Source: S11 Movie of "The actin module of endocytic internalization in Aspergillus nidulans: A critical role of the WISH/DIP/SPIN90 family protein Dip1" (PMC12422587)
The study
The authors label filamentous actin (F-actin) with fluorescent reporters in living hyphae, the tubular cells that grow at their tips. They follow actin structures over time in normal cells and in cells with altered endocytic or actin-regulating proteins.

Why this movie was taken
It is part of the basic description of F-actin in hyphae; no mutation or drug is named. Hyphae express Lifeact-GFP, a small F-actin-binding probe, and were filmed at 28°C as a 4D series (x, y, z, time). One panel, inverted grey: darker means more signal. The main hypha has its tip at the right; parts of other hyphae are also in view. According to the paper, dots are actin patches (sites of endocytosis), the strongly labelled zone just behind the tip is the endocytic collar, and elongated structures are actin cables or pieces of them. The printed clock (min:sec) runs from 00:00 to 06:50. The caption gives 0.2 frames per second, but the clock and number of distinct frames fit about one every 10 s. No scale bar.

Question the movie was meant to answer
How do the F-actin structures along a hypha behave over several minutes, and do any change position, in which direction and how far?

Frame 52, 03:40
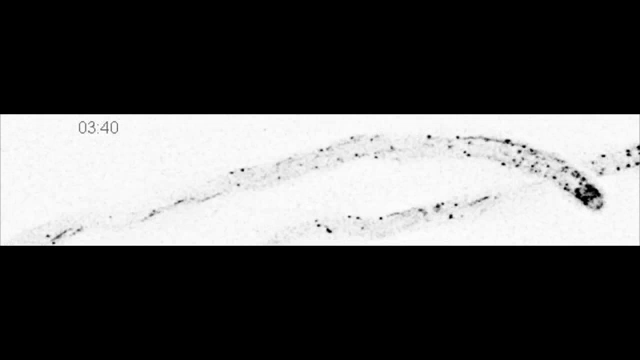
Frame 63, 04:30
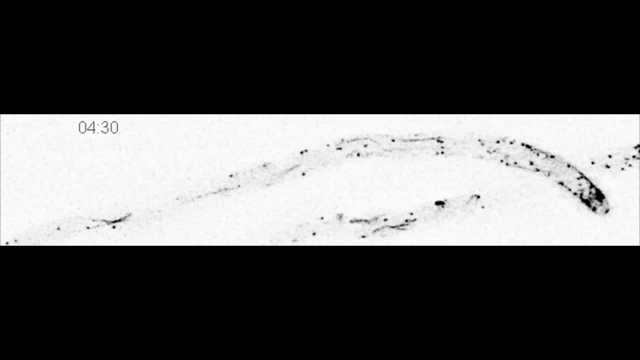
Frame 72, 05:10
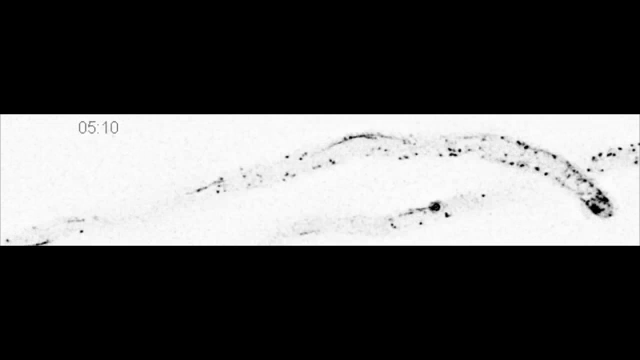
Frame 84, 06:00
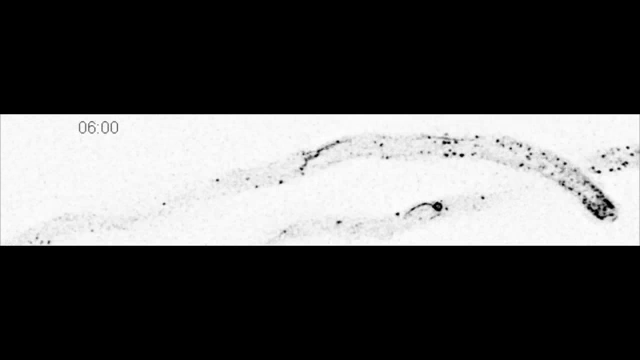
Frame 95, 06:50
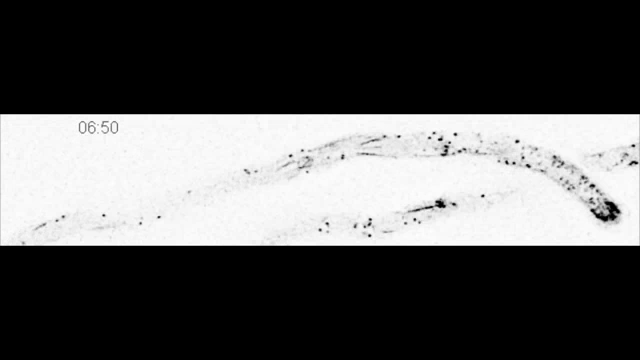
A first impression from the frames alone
A compact, intermittently ring-shaped F-actin body forms and stays nearly fixed. Frames: a loose ring-like group at 03:50 becomes a dense mass by 04:10, looks ring-shaped at 04:50, 05:20 and 05:50-06:00, and wanders only by a fraction of a hyphal width. It seems to shift inward from the cortex at about 04:50. Its diameter is well below the cell's width. Knowledge: septal actin in filamentous fungi begins as a tangle or strings that become a cortical ring spanning the cell. Inference: this could be an early or tilted septal assembly, but a small ring that opens and closes could also be F-actin coating an organelle such as a vacuole or endosome, an aberrant endocytic aggregate, or a coiled cable.

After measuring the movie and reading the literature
A long-lived actin knot with a cable attached
In one neighbouring fungal hypha, a compact, occasionally ring-shaped clump of actin about one micrometre wide forms within a minute, stays near one place until the movie ends, and has an actin cable on one side that does not crawl away as such cables usually do.

First, what is missing. This is one body in one of four hyphae measured. There is no membrane, septum or endosome marker and no z-stack, and the movie stops before its fate is known. Its cause is untested.

The structure is real. A loop of dots at 03:50 is gone at 04:00. A dense body appears at 04:10 and is present in all 17 images to 06:50. From 04:50 it is 6-9 px thick in 12 of 13 images, while the thickest other object outside the collar is 4 px or less in 41 of 42. It is clearly hollow in only 3 of 17 images; there its signal peaks 3 px from the centre, whereas the median profile of 315 ordinary patches peaks in the middle. By an inferred scale it is about 1 um wide in a hypha of about 2.4 um. It wanders 3.5 px per image but ends 0.9 px from its start: tethered, not fixed. The reported inward shift reverses.

The first reader missed a cable on its left, 3-4 um long in 8 of 9 images from 05:30, shrinking to 7 px in the ninth. Its far end stays within about 5 px in those eight images. The paper's cable pieces crawl at about 0.13-0.4 um/s, at least 10 px between images. So the cable looks held, though successive cables cannot be excluded at 10 s intervals.

Several results limit the claim. Persistence alone is not special: patch-dense zones in this movie, S9 and S10 also score. Brief loops occur elsewhere. The detector that found no similar body in S9 or S10 also missed an open loop visible in S10. S1, S2 and S19 were only viewed.

One endocytic patch does not explain 160 s. I slightly favour a clump or shell with an attached cable (35%), because yeast pan1-18TA has clumps that hold endosomes and join cables. A coiled worm (30%) is nearly as likely, given the S10 loop. A septal precursor (20%) is open, since myosin strings here can gather and disperse, although known assemblies become hypha-wide. An end-on branch (10%) fits poorly with the wander.

The passages and figures I opened in the source paper (Figs 1, 2, 4 and the referee reply) do not describe it; Fig 4G, the only panel from S11, follows the growing hypha. New here is one timed, measured example in a hypha with no mutation named. Ranked as a new case of a known kind, moderate interest.

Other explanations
1. Coiled or snagged actin worm, about 30%. For: tail and ring are continuous at f81; cables occupy this region beforehand; a worm in S10 folds into a loop. Against: by eye the S10 loop lasts about half a minute, this body at least 160 s; the compact body precedes the joined tail by about a minute.

2. Septal precursor or aborted contractile ring, about 20%. For: MyoB strings in A. nidulans can coalesce, disperse and re-form elsewhere; the Neurospora tangle takes minutes. Against: known assemblies begin as broad cortical cables and become hypha-wide; this one starts small and remains under half the width. The movie ends too early to exclude it.

3. Branch pointing along the viewing axis, about 10%. For: patches gather where branches will emerge and later form a ring. Against: 7.9-px wander, and in Neurospora a cap precedes the ring.

4. Artefact (sharpening ring, saturation, repeats, stage movement), under 5%. Patches in the same images are not hollow and repeats were removed. Stage drift along the hypha was not cleanly measured.

5. Abnormal aggregate from stress or Lifeact, remaining share. High Lifeact stabilises A. nidulans cables; expression in this cell is unknown.

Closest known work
Nearest, PMC4775215 (opened, passages): yeast pan1-18TA makes cytoplasmic actin clumps that contain early endosomes and stably associate with cables. Same: compact clump plus cable. Left as new: one example in an A. nidulans hypha with no mutation named, about 1 um, intermittently hollow, timed from its start. The compartment is not shown here.

PMC4011870 (opened, passages): Neurospora septal tangle condensing into a ring; broad, cortical and hypha-wide, unlike this.

PMC3281053 (opened, passages): A. nidulans MyoB strings coalesce into septal rings, sometimes dispersing first; no evidence of spinning from one spot.

PMC4860496 (opened, passages): A. nidulans cables and septal rings with Lifeact and TpmA; high Lifeact stabilises cables. No small ring in the passages read.

PMC12387980 (opened, passages): Neurospora patch cap becoming collar in branches.

PMC10124863 (abstract only): ring or horseshoe prevacuolar compartments, 1-3 um, in Neurospora tips; membrane, not actin.

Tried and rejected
Repeated frames or ordinary patch blur: rejected.
Lasting inward migration: not supported.
Actin taken from other patches in the same hypha: not supported; 9.1, 7.5, 8.9, 8.6, 7.3 patches per image over time.
Persistence alone as proof of uniqueness: not supported. A patch zone in the main hypha (x525) reached 126 px in 100-230 s, close to the body's 136 px in 250-410 s; S9 and S10 also gave hits. Thickness, not persistence, sets this body apart.
Brief loops are not unique: a small one lies at left at f54 and is gone at f56, and S10 has a larger one.
Collar jitter as a control: collar tracking too noisy (4.7 px per step) to use.
Blurred-image registration for drift: no vertical shift, but along-axis values (-16.6 to +10) most likely reflect patch changes, so inconclusive.
S19 measurements: failed, wrong crop.
Late patch cluster at x445 in the main hypha: 61 px, no compact body.

